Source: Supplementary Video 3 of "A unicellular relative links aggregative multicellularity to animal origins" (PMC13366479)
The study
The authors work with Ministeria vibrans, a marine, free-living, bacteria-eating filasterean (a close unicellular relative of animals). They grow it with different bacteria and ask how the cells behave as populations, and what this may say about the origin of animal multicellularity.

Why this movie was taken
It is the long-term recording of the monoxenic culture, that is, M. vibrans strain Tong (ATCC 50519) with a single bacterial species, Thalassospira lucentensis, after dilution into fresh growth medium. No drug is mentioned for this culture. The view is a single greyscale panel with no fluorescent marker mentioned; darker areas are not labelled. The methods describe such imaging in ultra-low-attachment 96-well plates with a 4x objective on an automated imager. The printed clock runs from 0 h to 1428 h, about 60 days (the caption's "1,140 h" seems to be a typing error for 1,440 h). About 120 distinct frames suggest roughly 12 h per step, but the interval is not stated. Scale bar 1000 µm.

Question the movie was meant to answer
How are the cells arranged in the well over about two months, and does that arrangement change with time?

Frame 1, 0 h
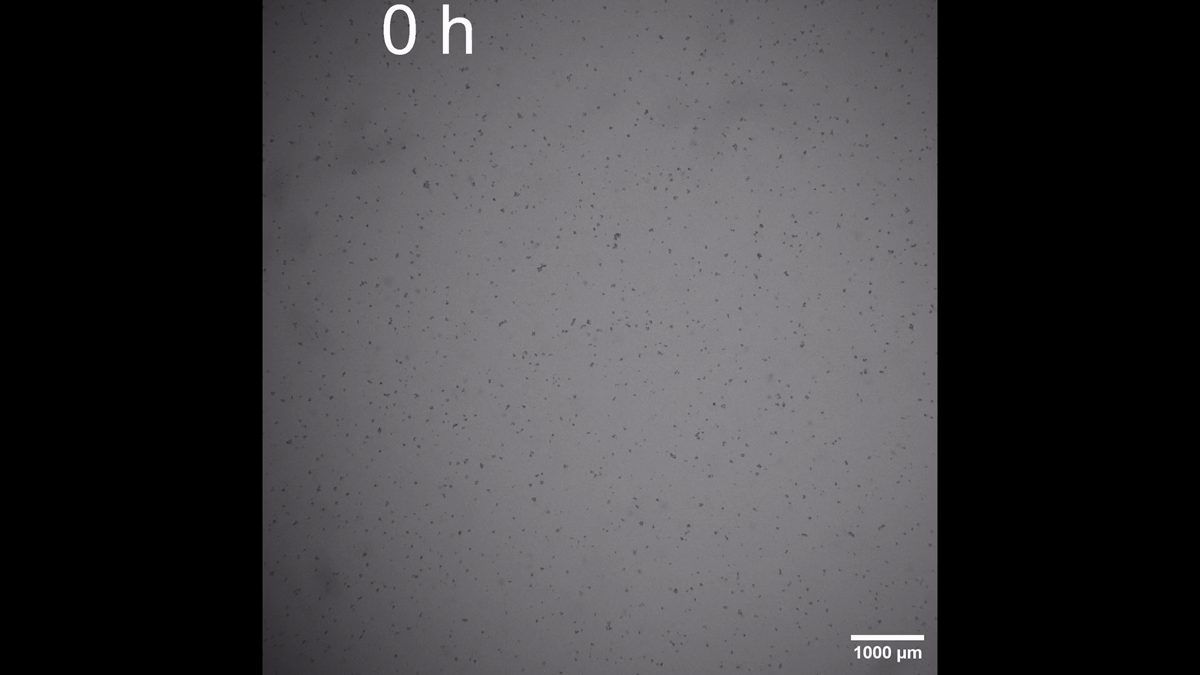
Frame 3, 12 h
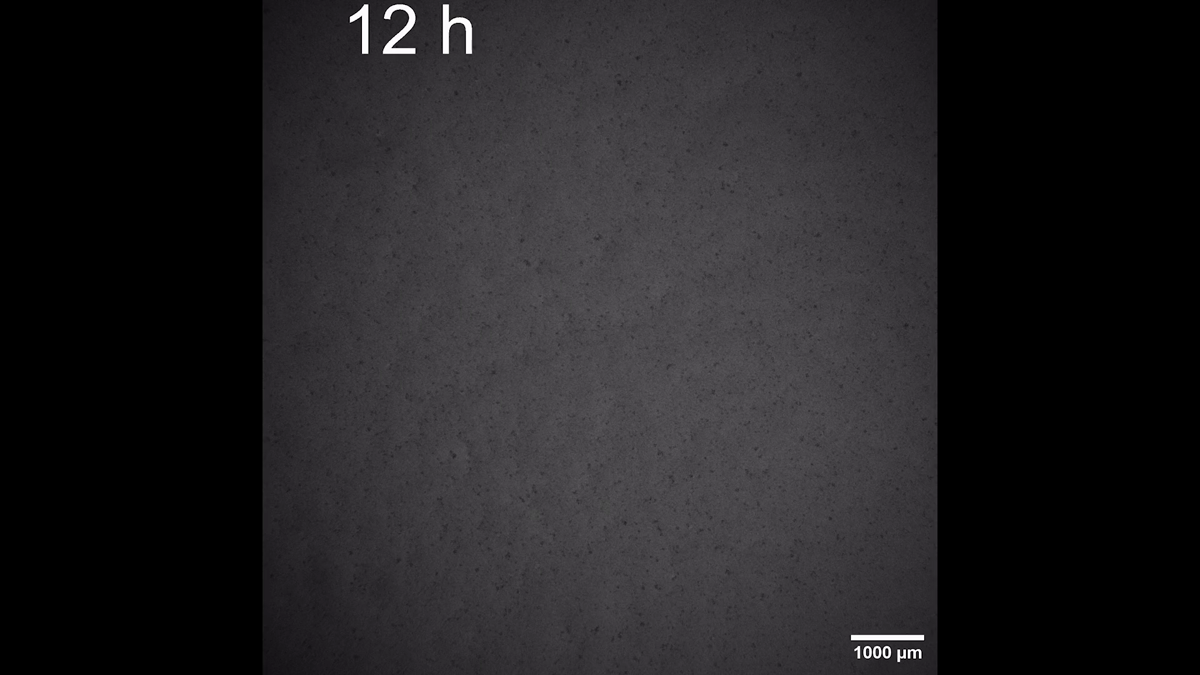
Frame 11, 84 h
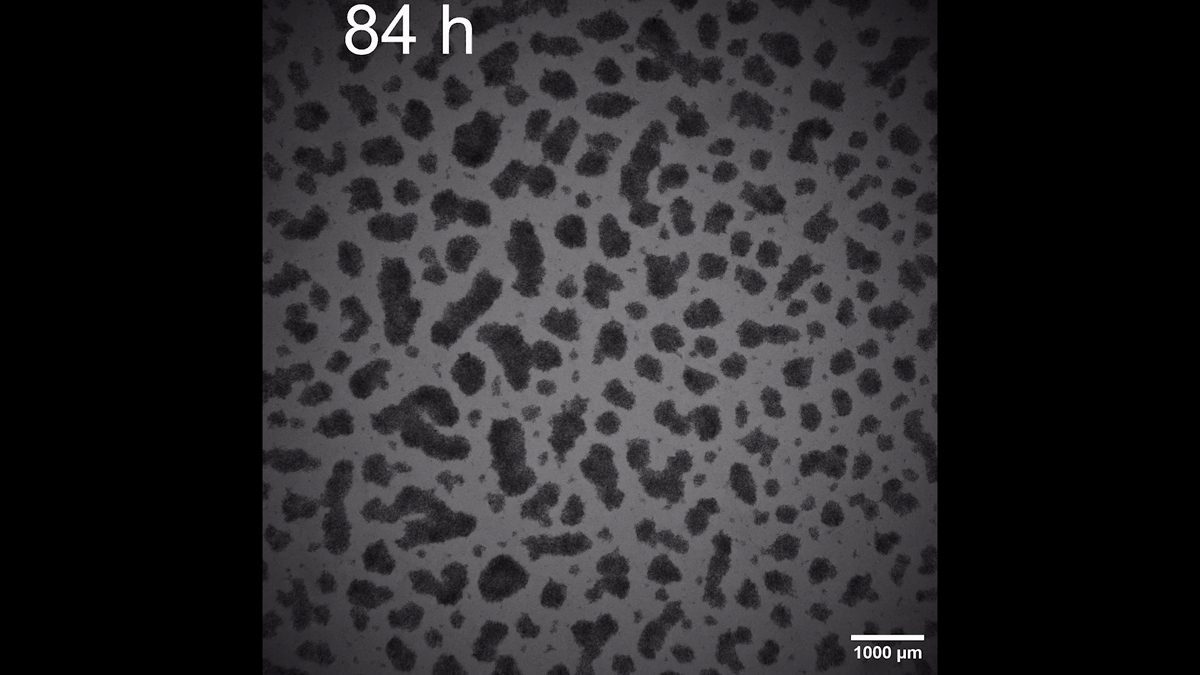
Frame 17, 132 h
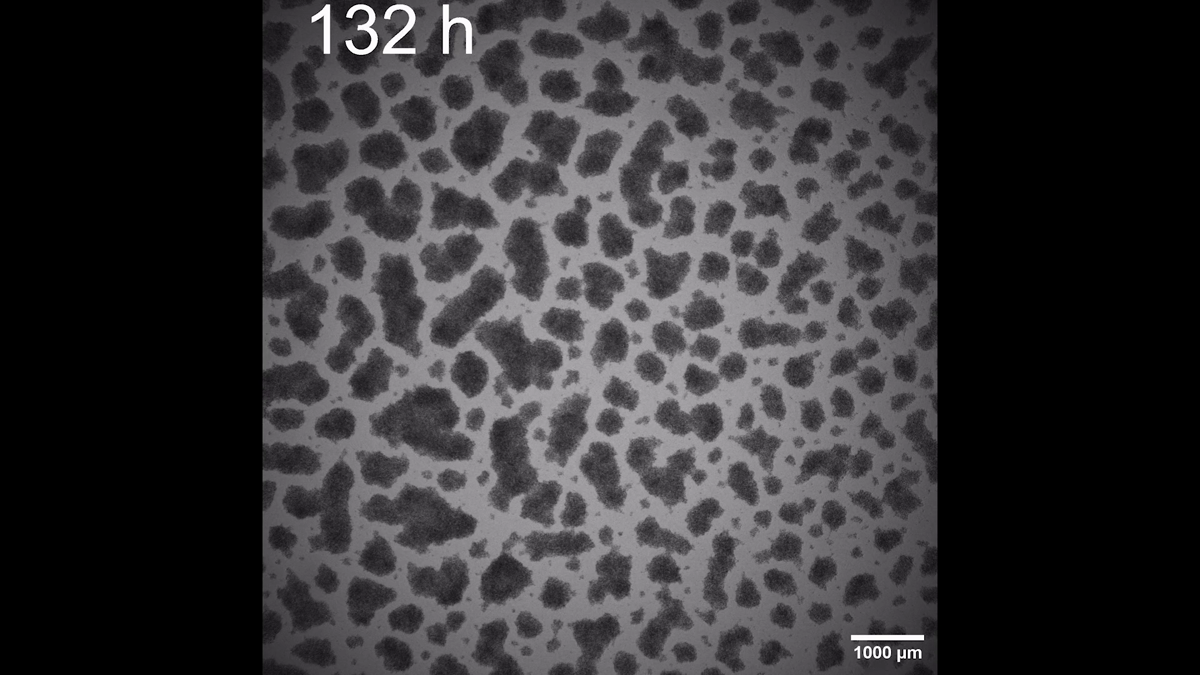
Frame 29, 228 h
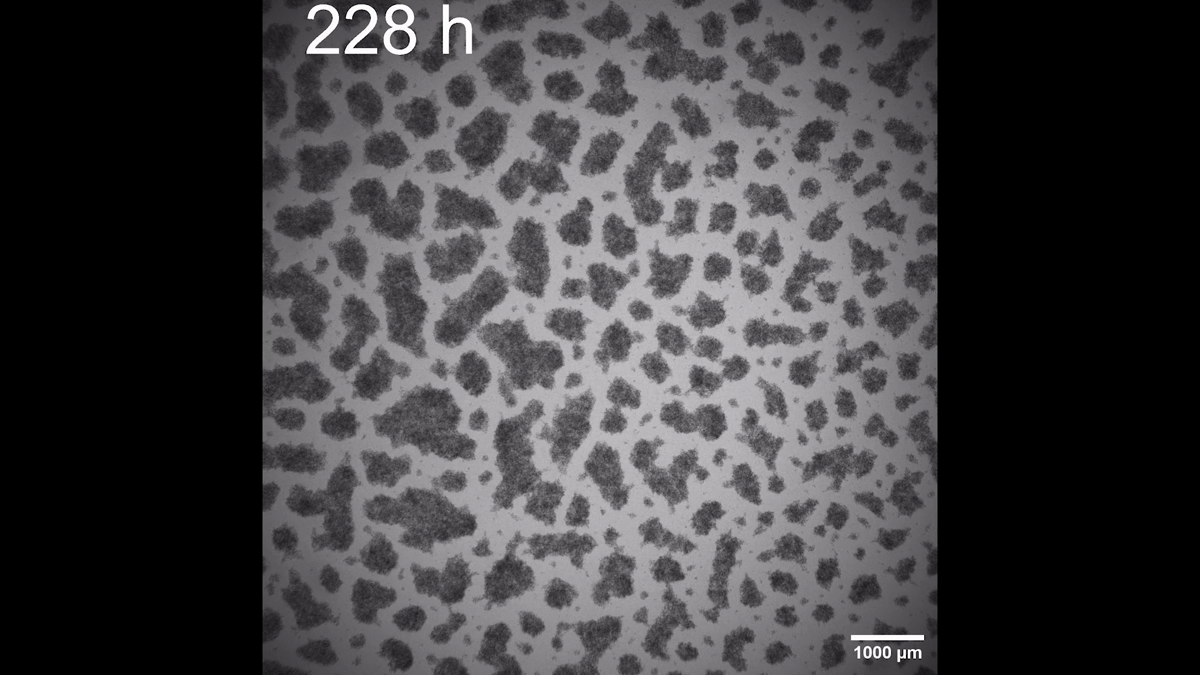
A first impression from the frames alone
A nearly even lawn of cells breaks up across the whole well into many spaced clumps, then coarsens. Frames: at 24 h only a fine grain is visible; by 72 h dense, spaced, often elongated aggregates fill the field with comparatively clear floor between them. The earlier notes place the first clumps at 36 h, everywhere at once. Established: the related filasterean Capsaspora can aggregate actively. Inference: near-synchronous onset with a typical spacing suggests a well-wide trigger (density, prey state or a secreted cue), or a physical instability such as a sticky, contractile cell layer pulling itself apart. Elongated, branched shapes would fit the latter.

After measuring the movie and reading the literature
Cell clumping starts unevenly across the view
Small clusters of this one-celled animal relative gather into larger, spaced clumps, as its authors report; in 2 of 4 faster movies, a single in-between frame each shows part of the view already rearranged while the rest is not, so the change does not start everywhere at exactly the same moment.

What is not known comes first. No movie opened here has frames close enough to follow how the change travels, none shows bacteria or flow, and no figure of the paper could be opened. Cause and trigger are therefore untested.

In the 60-day movie, Ministeria cells gather into spaced clumps that merge and then almost stop changing. Between 36 and 120 h density falls from about 20 to 3 per mm2, and the layout is then stable to 120 h (correlation 0.93-0.96). Spacing is more regular than chance, by an amount that depends on threshold. Counts drift later while contrast falls, probably a threshold effect.

The even lawn is not shown. Specks are present at 0 and 12 h, and the smooth 24 h frame is the darkest one. I take the darkening for bacterial growth, an inference; it may hide small clusters.

The faster movies add detail. Fine specks become larger spaced clumps in 4 of 4. In 3 of 4 (Videos 1, 2, 8) the pattern is abruptly replaced; the xenic Video 7 changes gradually. Contrast falls clearly beforehand in 2 of 4 (Videos 1, 8) and slightly in Video 2. With division blocked (1 movie), density still falls from 26 to about 10 per mm2 at 15-19% coverage: cells gather by merging.

In 2 of 4 movies, one frame each, part of the view has changed before the rest: lower right in Video 1 at 20 h, two opposite corners in Video 8 at 16 h; the change is complete one and two hours later. A coarser timing test does not show this order, and in Video 2 the two tests disagree on which side leads. So strictly simultaneous onset is contradicted in two wells, while onset within about two hours still holds. A spreading cue and slow fluid motion are both open.

Known already: the authors report merging of small clusters, onset near 18 h, independence from division, 60-day stability and probable filopodial retraction. Retraction on contact was filmed in Capsaspora. They leave the trigger open. I met no mention of unequal onset or the fade, but read only parts of the text and supplements, and one word search was unreliable.

Verdict: the listed finding is mainly the paper's own result with a misread starting state. What remains as possibly new is narrow: unequal onset in two wells, worth filming every few minutes. Lengths are provisional, since the printed scale gives a field wider than a 96-well.

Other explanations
1. Contractile sheet tearing into clumps: for, elongated shapes; against, fine clusters exist beforehand and number falls severalfold afterwards. No sheet seen, but none could be resolved. As sole cause 0.1. Local filopodial pulling fits the main explanation; not seen here.

2. Growth of fixed seeds by division: against, falling clump number, reshuffled positions (0.10-0.21 in V1 and V2) and merging under aphidicolin (1 movie). Growth probably adds area (V1 coverage 15% to 42%; V2 stays near 15%). As sole cause 0.05.

3. Strictly simultaneous trigger: for, the tile test, within 2 h in V1 and one step in V8; against, a check in 2 of 4 movies. 0.2. A near-simultaneous trigger, within about 1-2 h, is not excluded.

4. Fluid motion, bioconvection or handling moving loose cells: fits unequal onset and the bright rims in V1; rigid shifts were registered and do not explain it. No test for flow. 0.4 as cause of the unequal onset.

5. Turbidity or focus hiding clusters beforehand: likely part of the fade (0.5); cannot alone explain changed positions.

6. Image seam or uneven light: the boundary is slanting and irregular in V1, and only two of four corners change in V8. 0.1.

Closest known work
Nearest: PMC13366479 (opened, the source). Same: aggregation, merging of small clusters, onset near 18 h, independence from division. Left as new: only the unequal onset (2 of 4 movies) and the fade with brightness minimum before the change; in the parts read, neither is mentioned.

PMC13171883 (opened, passages): Capsaspora cells aggregate rapidly after lipid addition, as filopodia touching neighbours retract. Probably similar mechanics; the cue is added from outside; no travelling onset in the passages read.

PMC3870316 (opened, passages): active aggregation in Capsaspora, random clusters in normal culture.

PMC8759663 (abstract opening only, not opened): Enterobacter cloacae aggregates form from a uniform culture, move and merge; different organism. PMC10959527 (abstract opening only). Searches; none targeted aggregation waves or bioconvection, so novelty of the unequal onset is weakly tested.

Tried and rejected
One run returned nothing. Local-background thresholds gave unreliable area-weighted sizes because dark corners merged; the surface fit in a central crop is better but imperfect in frames 3, 4, 6 and from frame 13. The tile timing test went against a spatial order in V1 and V8 and gave the opposite side in V2; it uses a twofold power rise and one- or two-hour steps, so it is coarse, but it is not support. Local-correlation drops in V2 18-19 and V7 9-10 were rejected as image shifts of about 6 px: registered values are 0.79 and about 0.7. V2 20-21 is real (0.10 registered). V1 correlations of 1.00 are duplicated frames, so its true interval is 1 h. I withdraw my earlier wording that the switch 'sweeps in from the edge' and that the fade is in 3 of 4 movies.

